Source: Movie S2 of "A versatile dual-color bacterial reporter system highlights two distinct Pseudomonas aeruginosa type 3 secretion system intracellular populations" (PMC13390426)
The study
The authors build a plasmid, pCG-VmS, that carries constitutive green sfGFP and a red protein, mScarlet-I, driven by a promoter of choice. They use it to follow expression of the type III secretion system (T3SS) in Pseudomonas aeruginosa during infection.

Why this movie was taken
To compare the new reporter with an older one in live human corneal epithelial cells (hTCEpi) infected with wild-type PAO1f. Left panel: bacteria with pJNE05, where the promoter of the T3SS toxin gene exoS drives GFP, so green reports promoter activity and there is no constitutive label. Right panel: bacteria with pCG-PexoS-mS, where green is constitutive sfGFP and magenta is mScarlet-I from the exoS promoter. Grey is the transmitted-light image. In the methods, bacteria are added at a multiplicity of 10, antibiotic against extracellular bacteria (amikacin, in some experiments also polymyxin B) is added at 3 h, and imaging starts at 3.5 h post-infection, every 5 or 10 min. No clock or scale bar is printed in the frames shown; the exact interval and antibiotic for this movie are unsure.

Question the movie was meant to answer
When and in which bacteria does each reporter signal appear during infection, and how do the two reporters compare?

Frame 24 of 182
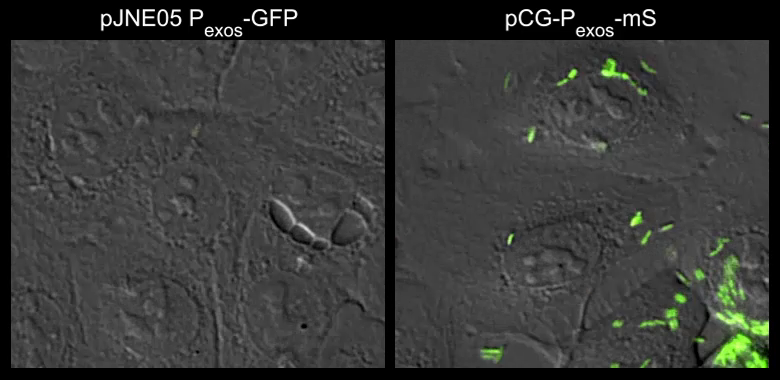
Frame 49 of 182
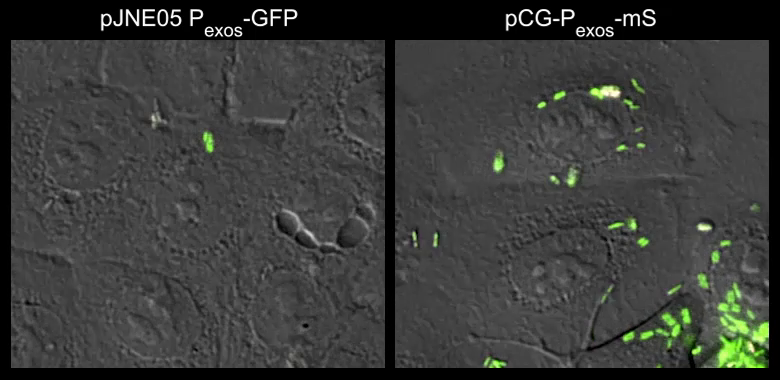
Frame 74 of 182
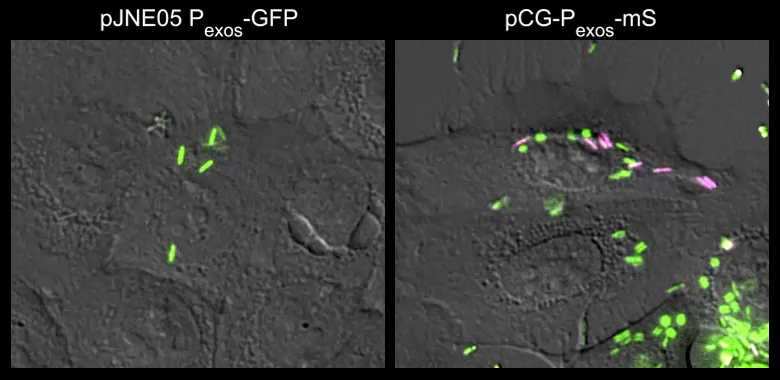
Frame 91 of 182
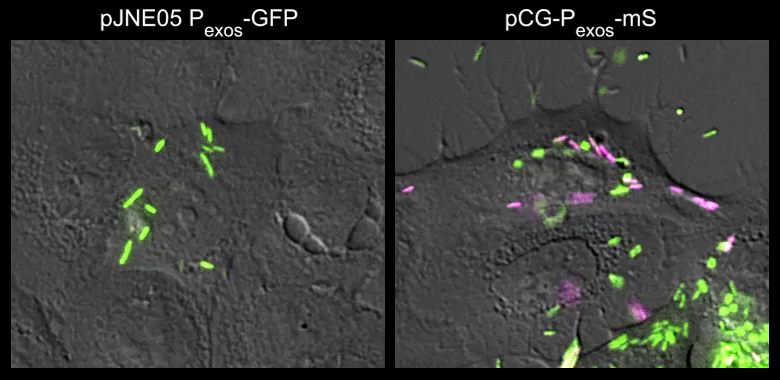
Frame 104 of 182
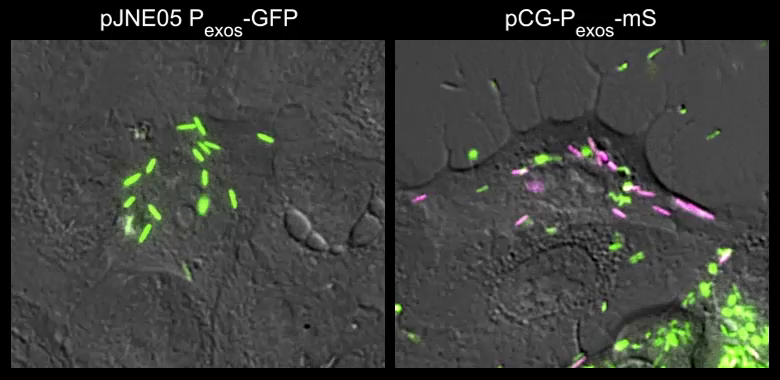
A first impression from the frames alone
Compact silent bodies in one host open almost together, with no induced bacterium seen in that cell. Slender sfGFP rods become square side-by-side pairs (frames 11-49), then several round bodies of similar size (62-78). These give way between about 81 and 88 to many thin rods with no mScarlet-I. Known work links vacuole escape to the T3SS. Near-synchronous opening of T3SS-silent bodies points to a shared host trigger, such as vacuole rupture, tension or a shape change, rather than each bacterium's own induction. An alternative is that all the bodies tipped from end-on to flat when the cell changed height. An mScarlet-I-bearing cluster appears at the junction below at about frame 88, so help from outside the cell is also possible.

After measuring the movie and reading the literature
Two of three silent bacterial clumps open
In one human eye cell in one movie, two of three tight round clumps of bacteria whose toxin-system reporter looked dark came apart into separate rods within about ten minutes, while the third stayed closed, and why they opened was not tested.

The deciding tests cannot be run here: the movie has no membrane or rupture marker, calcium signal, z-stack, separate red channel or mutant, and the event was seen in one host only. The cause is therefore untested.

What is seen is narrower than the first reading. Rods in the wedge-shaped corneal cell become square pairs and then round bodies. Only 73 of 182 frames are distinct. One round body deforms at frame 79, its neighbour at 81, and both are separate rods at 84, about ten minutes in all. The third round body in the same cell stays compact at least 40 min longer. So two of three opened.

The loosening is probably real. With the third body masked, the spread of green signal grows from 11.6 to 19.9 px between frames 79 and 89, saturated pixels drop, and two nearby bodies do not open then. Against this, the outline of the whole group did not widen at frame 84 and green in a fixed box rose and fell back. The round shapes had themselves appeared abruptly from elongated bundles, so tilting probably contributes.

The separate rods are dark for exoS: 0-3% of wedge pixels pass the excess threshold at frames 76-99, against 49-65% in the T3SS-on host. Later the wedge reaches 8-13.5%, with no frankly magenta pixel, so weak late expression remains possible.

A shared host trigger is not supported by counts. Two random openings would fall this close in 6-15% of draws, the pair was chosen afterwards, and the third body disagrees. A single compartment or mechanical coupling would look the same. Other clusters also change nearby: a neighbour sprouts at 91-104 and a cluster in the middle host rearranges at 79-94. The magenta object at the junction comes after the opening. Other movies do not repeat it: in S3 none of two silent bodies in one host opened, and in S1's left panel the dispersing groups were the brighter ones in mScarlet-I.

Fig 7B prints this field, but the passages read do not mention the event; Fig 8 and Fig S2 do not show it. Release of T3SS-off bacteria with help from T3SS-on bacteria, through calcium, is already published in this cell line. What is left is one wild-type example of dark bodies loosening. Whether the rods reached the cytosol is open, since compact bodies return by about frame 120-134.

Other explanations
1. Tilting from end-on to flat. FOR: roundness arose abruptly; host edge moves at 84-91; group hull does not widen at frame 84. AGAINST: rods spread (radius of gyration 11.6 to 19.9 px), third body stays round, DIC sharpness has no jump. As the whole explanation 0.2; likely a contributor.
2. One local event: A and B lie about 16 px apart, so one compartment or one bundle pushing the other gives apparent synchrony. Not excluded; 0.3.
3. Two independent openings close by chance: 6-15% under a simple random model for a pair chosen after viewing; 0.2.
4. Vacuole enlargement or splitting with intact membrane. FOR: rods stay local, compact bodies return by about frame 120-134. 0.35.
5. Own T3SS induction below detection or not yet mature. FOR: weak wedge excess of 8-13.5% from frame 114. AGAINST: no frankly magenta pixel to frame 181. 0.25.
6. Focus or encoding artefact: controls did not open at 79-86. Under 0.05.
These overlap and do not sum to one.

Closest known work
NEAREST, opened: PMC12339937 (Nat Commun 2025). SAME: hTCEpi and PAO1; T3SS-off (exsA mutant) and wild-type bacteria are released from vacuoles when T3SS-on bacteria are present, mostly outside the cell, through the translocon and Ca2+ influx; release about tenfold above the double-invasion prediction. DIFFERS: vacuole counts per population with arabinose-induced labels, not a native exoS reporter in each bacterium; the passages read give no timing of neighbouring vacuoles in one host; its model has cytosolic bacteria strongly expressing T3SS.
LEFT AS NEW: one live example, in wild type with a dual reporter, of 2 of 3 dark bodies loosening without clear exoS signal.
Opened in passages: PMC9765609 (mBio 2022): persistent T3SS-off vacuolar bacteria seen as merged round fluorescence; no opening of silent bodies in passages read.
Abstracts only: PMC8853526, PMC3776860, PMC6586356, on vacuole escape and ExoS.

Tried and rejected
Threshold counts gave no rod number before and after, because bodies merge and clip. Hull area did not support spreading at frame 84; the hull includes the third body and left-hand rods, so radius of gyration with the third body masked was run and did show spreading. Fixed-box green rose then fell, so conservation is not claimed. An automatic census of dark bodies lost or merged several tracks, including A, and gives no field-wide rate. The extracellular mScarlet-I control failed: few pixels, noisy. The magenta object as trigger was rejected: it appears at frame 91, after opening. Host contraction alone was not enough in S3. A search for synchronous opening in one host found no close match.

